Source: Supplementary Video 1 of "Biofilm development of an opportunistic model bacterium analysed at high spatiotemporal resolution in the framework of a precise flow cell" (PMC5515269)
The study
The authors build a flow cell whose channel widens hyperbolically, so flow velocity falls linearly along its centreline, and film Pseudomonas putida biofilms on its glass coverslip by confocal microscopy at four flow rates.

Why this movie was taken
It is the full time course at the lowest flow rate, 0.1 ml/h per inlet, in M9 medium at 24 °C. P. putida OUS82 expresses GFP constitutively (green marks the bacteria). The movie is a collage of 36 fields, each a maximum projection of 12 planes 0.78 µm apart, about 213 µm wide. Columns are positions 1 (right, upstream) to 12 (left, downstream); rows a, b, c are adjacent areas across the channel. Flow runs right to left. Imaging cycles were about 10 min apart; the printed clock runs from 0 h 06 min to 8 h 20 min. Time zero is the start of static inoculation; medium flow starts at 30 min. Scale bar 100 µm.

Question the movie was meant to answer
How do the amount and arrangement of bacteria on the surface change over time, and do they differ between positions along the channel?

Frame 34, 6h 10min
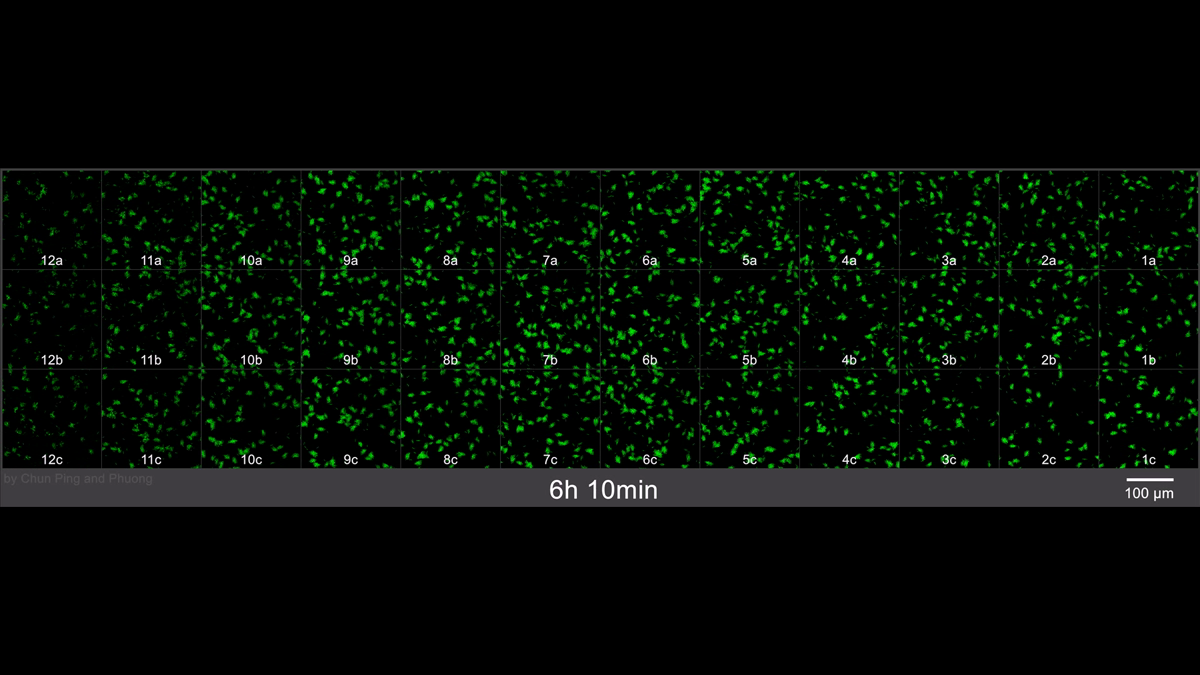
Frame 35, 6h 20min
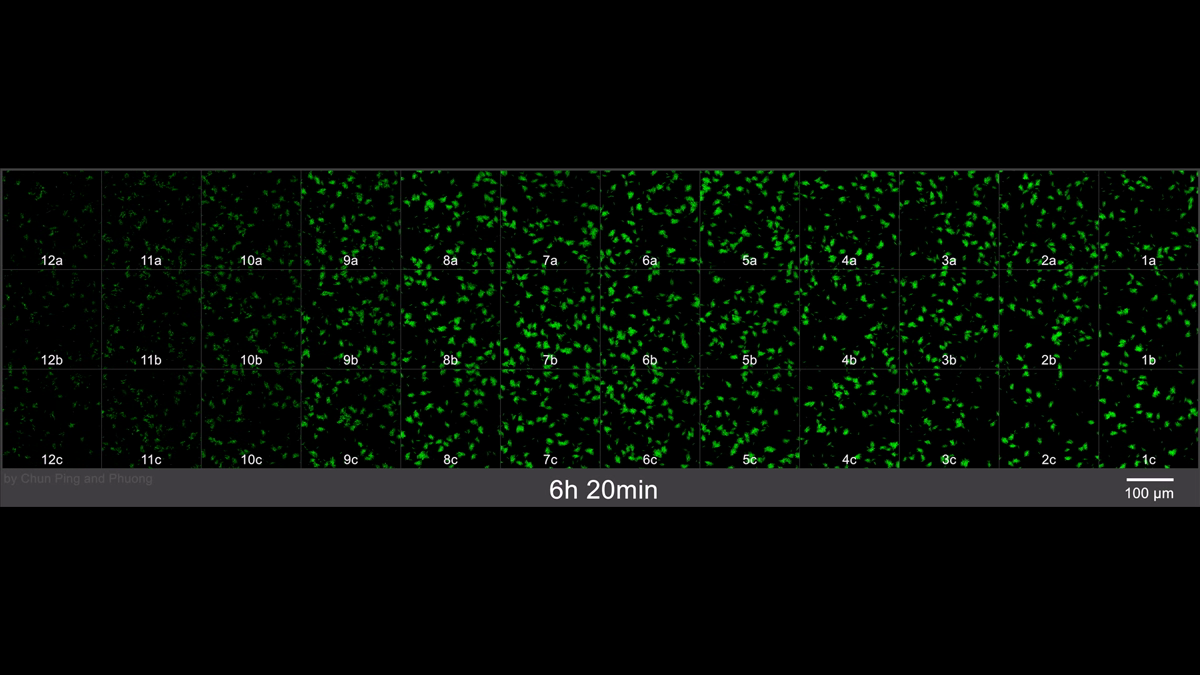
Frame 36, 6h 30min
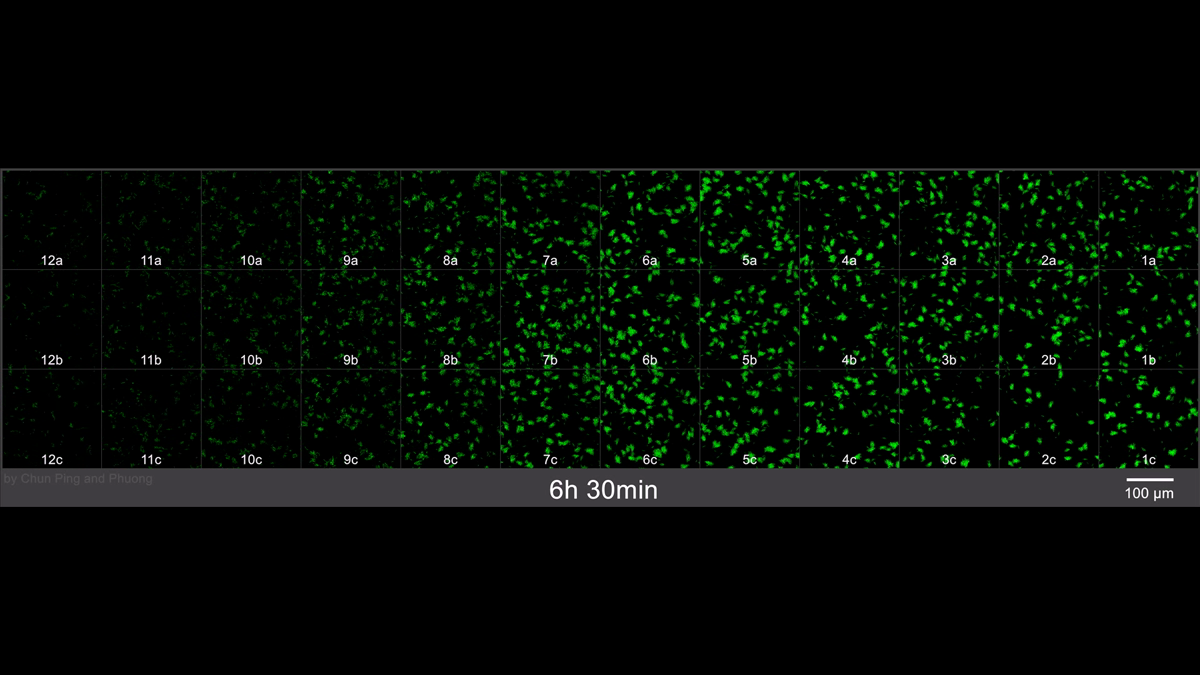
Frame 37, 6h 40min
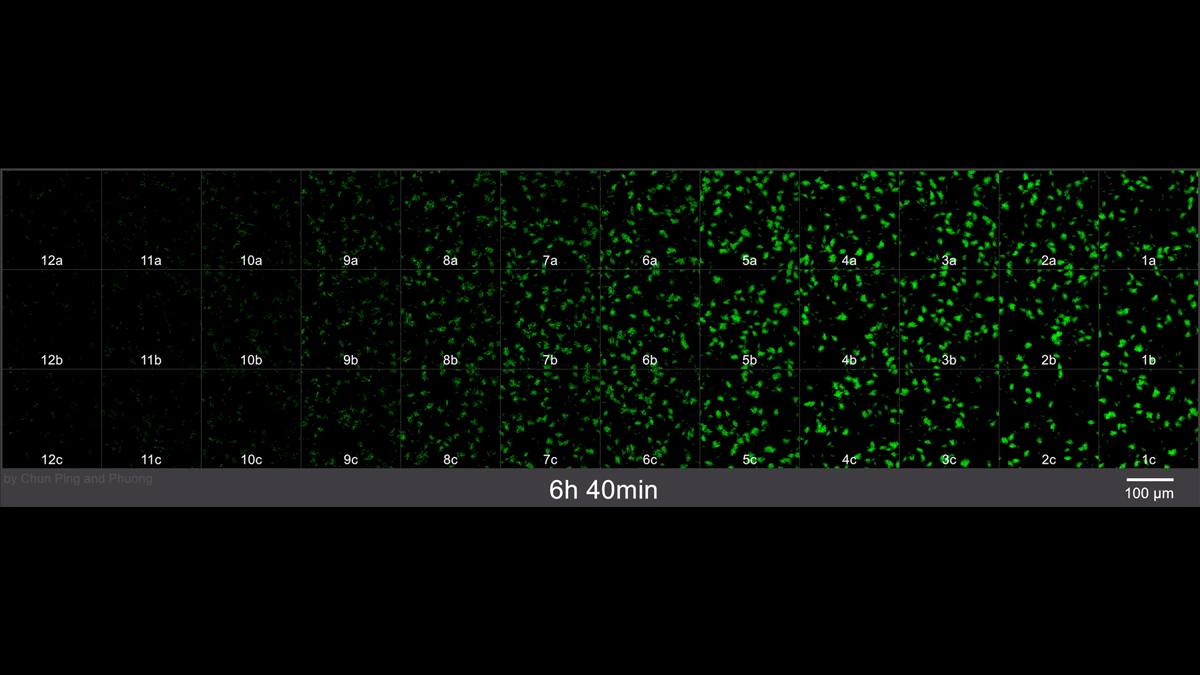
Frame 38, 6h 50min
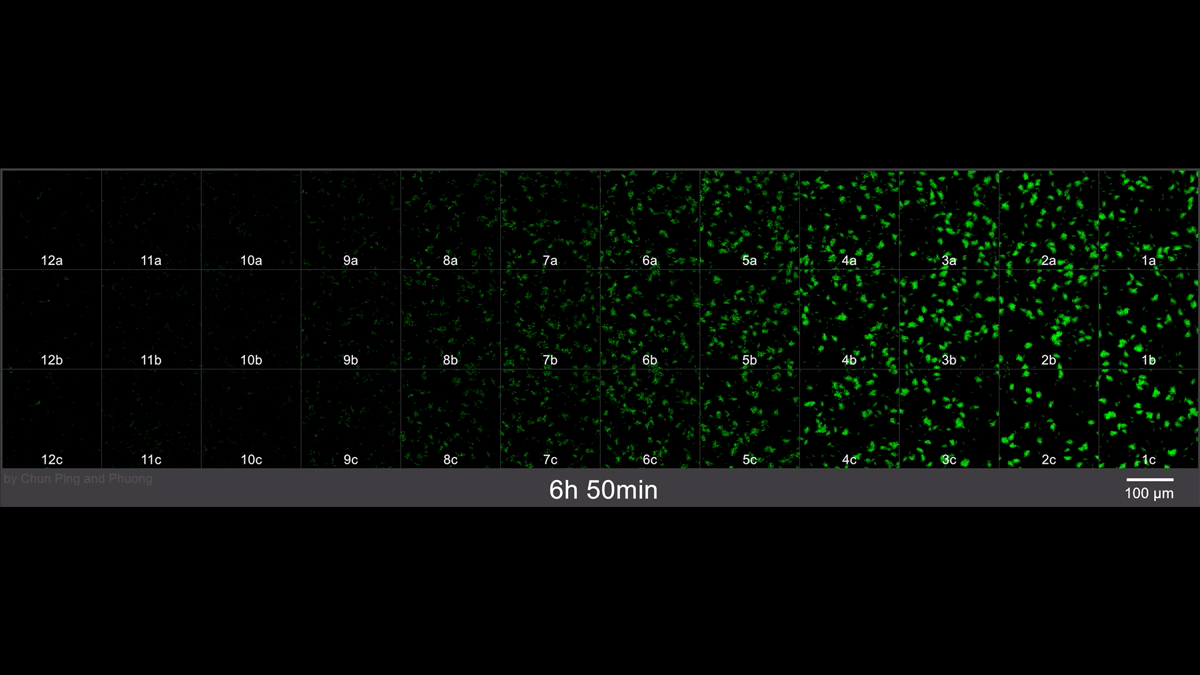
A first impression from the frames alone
A dispersal front travels against the flow and empties the coverslip in ordered sequence. Seen: groups at position 12 dim and break up between 6h00 and 6h10. The same change reaches position 8 by 6h30, position 4 by 7h00 and position 1 by about 7h10, while groups ahead of it stay filled and growing. By 8h20 only sparse rods remain. Order against the flow rules out a simple downstream-carried pulse, and loss beginning where velocity is lowest argues against shear stripping. Established: carbon starvation can trigger P. putida biofilm release through low cyclic-di-GMP and LapG cutting LapA. Inference: rising consumption upstream starves each position in turn. A secreted signal that accumulates along the channel, or an age or density clock, could give the same order.

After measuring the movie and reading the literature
Bacteria leave the glass downstream first
In a slowly flowing channel, attached bacteria let go of the glass first at the outlet end, and the release then spreads to the inlet over about an hour; this is real, and it is the source paper's own reported result.

No test of the cause was possible: the files hold no oxygen map, mutant, spent-medium feed, flow reversal or fixed-cell control. What follows confirms a pattern, not a mechanism.

Bacteria on the coverslip grow as small clusters for six hours and then let go, first at the outlet end and last at the inlet. At 0.1 ml/h this holds in 33 of 33 neighbouring pairs of fields by half-loss, with 14 ties and no reversals by peak frame. Position 12 halves between 6h00 and 6h10; position 1 peaks at about 7h00 while upstream fields keep brightening until their turn.

Brightness steps inside imaging cycles suggest the scan ran from 1 to 12, against the front, and a cycle lasts 7 minutes, so scanning cannot make a delay of about 63 minutes. At position 7a, the one field seen closely, clusters loosen into rods and area falls about tenfold at 6h20-7h20. Cells also dim by about 29%, so some apparent loss is fading.

The pattern repeats at 0.5 and 1.5 ml/h, compressed and noisier (21 and 24 of 33 pairs). At 4.0 ml/h it is weak: peak order remains, but half-loss pairs split 17 to 16.

The reader's interpretation is partly supported. One argument is wrong: loss does not begin where flow is slowest. Position 12 sits in the narrow outlet, about as fast as position 2, yet disperses before it in 3 of 3 rows at 0.1 ml/h, by over an hour. Its lead over the slow position 10 is lost at 1.5 ml/h (0 of 3 rows), so a flow contribution is not excluded there. At 0.1 ml/h, distance along the stream orders the times better than speed or early density, which favours something the water gains or loses as it passes cells.

Depletion and product build-up remain unseparated. A consumption model fits no better than a line, and two supply laws miss the observed delays on opposite sides. LapG and cyclic-di-GMP are known in P. putida starvation release but are borrowed here.

The source paper states the downstream-to-upstream order, gives 63 minutes, plots it for seven runs, and postulates upstream metabolites diluted by flow. All six figures were checked; six supplementary videos and the supplementary PDF were not. The observation is real and already published as a headline result. Nothing in it is new; only the cue remains open.

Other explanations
1. Secreted metabolite accumulating downstream (the authors' postulate): predicts the same order and a delay at faster flow; not separable from depletion here. 0.35.
2. Steady nutrient-flux limitation of growth: the paper argues against it, as doubling time and maximal biovolume do not differ along the channel. A late sharp oxygen or substrate threshold would escape that argument (inference).
3. Low velocity or shear: the first reader's statement that loss starts where velocity is lowest is wrong; position 12 is fast. Speed alone cannot separate 12 from 2 (3 of 3 rows). But time does correlate with velocity (r = 0.65), and at 1.5 ml/h the slow position 10 goes first, so a minor flow contribution is not excluded. As sole cause 0.03.
4. Age or density clock: fields have equal age. Raw correlation of time with early cover is -0.51 (denser fields earlier); after removing distance it is -0.08, and the paper finds little effect of initial number. 0.05.
5. Scan order, gain, focus or fading alone: scan inferred to run the other way; 63 min exceeds the 7 min cycle; 7a loses area at 4 of 4 thresholds. 0.03. Fading contributes.
6. Pulse carried from the inlet: wrong order, about 7 min transit. An agent entering from the outlet is unlikely but not tested. About 0.03.
Remainder: unknown.

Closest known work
Nearest: PMC5515269 (the source; opened): same movie, same front, quantified over seven runs. Nothing in the observation is left as new; the starvation/LapG reading differs from its metabolite postulate but is untested.
PMC5741744 (passages opened): starvation-induced P. putida dispersal through the stringent response, BifA, c-di-GMP and LapG/LapA; no moving front in the passages read. It cites Gjermansen 2005 and 2010 on the same theme (not opened).
PMC10617509 (passages opened): lists oxygen deprivation and carbon starvation as triggers in P. aeruginosa; no flow order in the passages read.
PMC7500354 (passages opened): model of signals carried further downstream and diluted by faster flow; same transport logic, quorum sensing rather than dispersal.
PMC3419228 (abstract opening only): glucose-starvation dispersal of P. aeruginosa in flow cells.

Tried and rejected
Scan-order artefact (gain steps inside cycles) and fading without loss (7a): rejected. Local velocity and early density as sole orderers: rejected. Strict quota and cube-root scaling: both missed the delays. Front shape as a test of depletion: not discriminating; widths were read from a figure. A claim that the order repeats equally at all flows: withdrawn after the pair counts. Position 12 before 10-11 as a general rule: narrowed to 0.1 ml/h and, for position 10, 0.5 ml/h. Eight literature searches found no separate report of an upstream-moving dispersal front; not exhaustive.

